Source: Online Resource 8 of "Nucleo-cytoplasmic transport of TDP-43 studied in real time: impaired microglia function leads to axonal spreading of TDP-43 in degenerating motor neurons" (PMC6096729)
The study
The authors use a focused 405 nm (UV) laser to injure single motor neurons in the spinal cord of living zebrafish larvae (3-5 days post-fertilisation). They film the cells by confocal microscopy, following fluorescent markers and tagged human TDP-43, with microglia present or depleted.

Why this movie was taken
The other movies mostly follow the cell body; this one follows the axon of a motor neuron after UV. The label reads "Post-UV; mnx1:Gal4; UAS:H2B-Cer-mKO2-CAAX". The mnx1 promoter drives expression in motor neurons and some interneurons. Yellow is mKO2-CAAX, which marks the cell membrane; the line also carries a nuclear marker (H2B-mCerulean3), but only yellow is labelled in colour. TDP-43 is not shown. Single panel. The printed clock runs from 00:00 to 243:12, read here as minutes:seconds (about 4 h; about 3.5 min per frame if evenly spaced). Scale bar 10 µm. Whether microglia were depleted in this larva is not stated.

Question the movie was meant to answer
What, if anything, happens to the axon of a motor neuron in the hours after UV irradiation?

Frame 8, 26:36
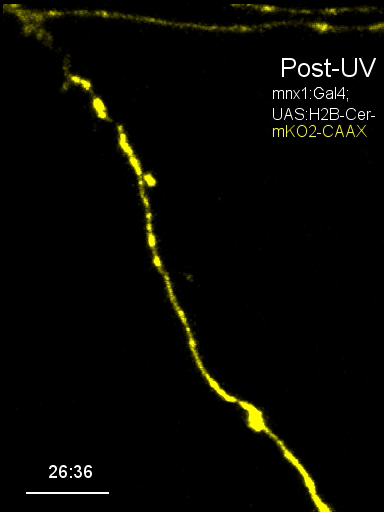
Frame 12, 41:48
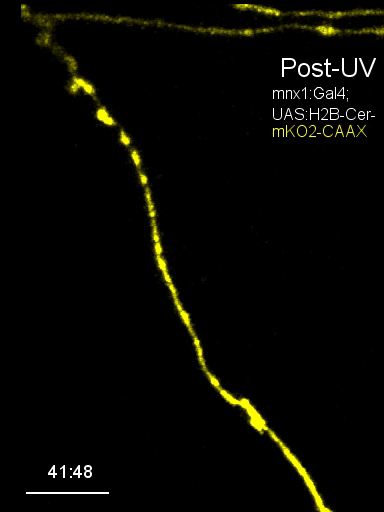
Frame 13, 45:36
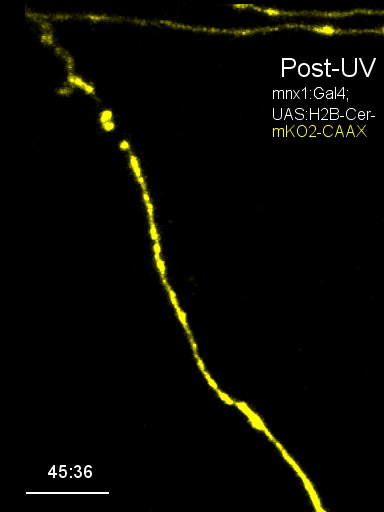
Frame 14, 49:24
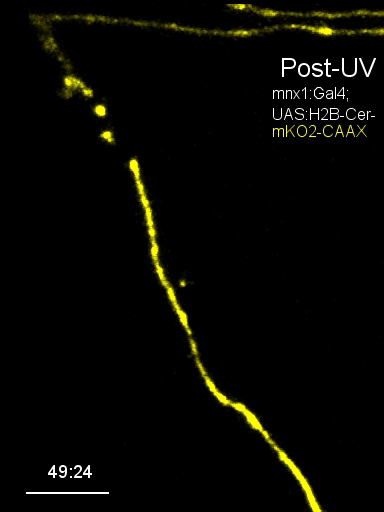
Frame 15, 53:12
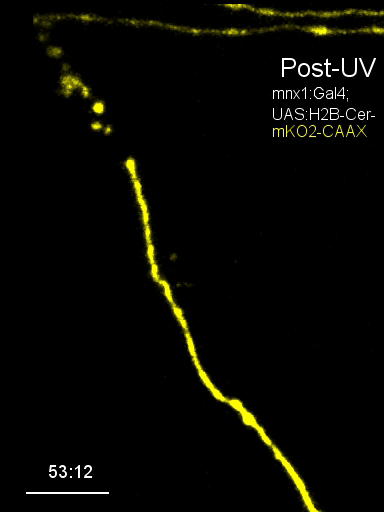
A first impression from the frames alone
Faint labelled specks recur at nearly the same spot beside the mid-shaft, before and long after that spot becomes the kink. Seen: weak mKO2-CAAX specks lie beside the mid-shaft at 26:36, faintly around 41:48-45:36, clearly at 49:24 and 53:12, and again at 136:48-144:24. Measured by eye from the cord-side stump or its debris, the site seems constant to within about 1-2 µm despite field drift. The kink is first visible at 53:12, directly opposite. My notes treated these specks as separate pieces of shed debris. Inference: a stationary unlabelled cell (macrophage, crest-derived cell, glia or muscle) may be docked there and repeatedly take labelled membrane from a still-continuous axon, before and after severing. A thin side branch or fixed autofluorescent spot is also possible. By 152:00-159:36 the patches change position, which fits material moving within or with a cell better than a fixed spot. The signal is close to noise.

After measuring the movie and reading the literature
Dying axon sheds specks on one side
In one UV-injured zebrafish motor axon, small pieces of labelled membrane appear beside the shaft in two bouts, all on the same side, and both bouts return to one spot, though specks also lie elsewhere along the shaft.

What cannot be tested comes first: this movie has one axon, one label and no depth, so no cell beside the axon can be shown or ruled out. Microglial status is unstated.

The specks are real. Beside this axon I count 26 detections in 17 frames (14 episodes), all on the right and none on the left. Specks pasted on the left were found in 161 of 161 trials. The side holds over thresholds; only the loosest setting, reaching closest to the shaft, gives 4 faint left objects against 36 right. Objects touching the shaft were excluded, including 30 left detections mostly from the kink swelling, so very close left specks could be missed. Neighbouring frames are not independent, so this is one axon and two bouts, not 26 cases.

The recurring spot is also real: specks opposite the later kink fall within 1.7 µm in frames 7-16 and 36-44, bar frame 9. Whether it is special is undecided. Twelve of 26 detections lie in one 2.2 µm window (p = 0.011 if frames are independent), but treating episodes as blocks gives p = 0.20, and the match between bouts p = 0.098. Fourteen of 26 lie elsewhere along about 12 µm. No separate speck is found in frames 17-35, about 72 minutes, while the kink persists.

Two things I first offered as support do not hold. The bouts do not both coincide with thinning: the shaft is losing brightness in 2 of 8 speck frames of bout 1 and 7 of 9 of bout 2. And the specks do not move consistently toward the cord: positions go both ways.

The plainest reading is debris shed by a dying axon: a right-side bulge becomes a bud, and a free speck is then beside the axon (identity inferred). Whether tissue shape or an unlabelled cell keeps it on one side is open; I put a cell at 45% and a cell docked at the kink at 15%.

The paper uses this movie for axonal beading and disintegration, draws loose pieces in Fig. 8d, and shows fragments leaving a soma in Fig. 6. Debris after the same UV method is published (PMC4553390), as is its clearance in zebrafish nerves. What remains new is small: one-sided debris in two bouts, with partial return to one spot, in one axon. None of five other movies can test it. Labelled macrophages and glia, with z-stacks on several axons, would decide.

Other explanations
1. Cell docked at the kink taking repeated bites (first reader): about 15%. For: 1.7 µm recurrence; 12 of 26 detections in one 2.2 µm window, p = 0.011 at frame level. Against: p = 0.20 by episode block and 0.098 between bouts; 14 of 26 elsewhere; no specks in frames 17-35 while the kink stays. An empty gap does not prove the cell left.
2. Passive debris confined to one side by tissue, no cell: about 40%. For: side, spread, to-and-fro displacement. Against: quick loss; return to one spot.
3. Mobile phagocyte or glial process along this side: about 30%. For: side, changing positions, known biology. Against: no marker, inconsistent direction.
4. Thin side branch at the kink: about 10%. For: faint bridging in frames 37-39 and branching in this line's healthy axons. Against: cannot explain free specks along 12 µm; none in frames 1-6.
5. Fixed autofluorescence: below 2%. Absent in frames 17-35; peaks 15-112.
6. Noise, compression or label artefact: below 2%. 0 left at 12 of 15 settings with inner limit 1.0-1.6 µm shared out as in a check (14 of 15 in full: the only exception is threshold 6 with inner limit 1.0 µm, 4 left); 161 of 161 pasted specks recovered.
7. Another labelled neurite: below 3%; none continuous at raised gain.

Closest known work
Nearest: PMC4553390 (opened in passages): the same UV method in zebrafish spinal neurons gives blebbing down the axon, AnnexinV-positive debris fragments around the dying neuron, and microglial uptake. Left as new: only that in one motor axon all separate debris lay on one side, in two bouts, with partial return to one spot.
PMC3780720 (opened in passages): cut lateral line axons fragment at about 3 h and are cleared; leukocytes contact fragments. Sensory axon.
PMC4109997 (opened in passages): motile cells take up label from degenerating sensory axons; macrophages and glia phagocytose debris.
PMC7963485 (opened in passages): microglia take pieces of intact frog retinal axons in vivo.
PMC12150055 (opened in passages): stressed axons bleb and expose phosphatidylserine; macrophages remove viable axons.
PMC10110399 (abstract only): Langerhans cells engulf axon debris in zebrafish skin.
PMC6096729 (source, opened).

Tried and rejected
Rejected: noise and fixed autofluorescence. Withdrawn from my first report: "no clustering" (now mixed, p = 0.011, 0.098, 0.20, 0.62 depending on what is treated as independent); "both bouts overlap thinning" (bout 1 falls in only 2 of 8 speck frames); cordward motion as evidence for a cell. Blob detector in a check merged specks with the shaft. Band counts in a check were contaminated on the left by the kink swelling and lower bend. Registration is vertical only. Episode grouping (one frame, 14 px) is my choice. All thresholds and the window were chosen after seeing the data. No comparable axon in the other movies.

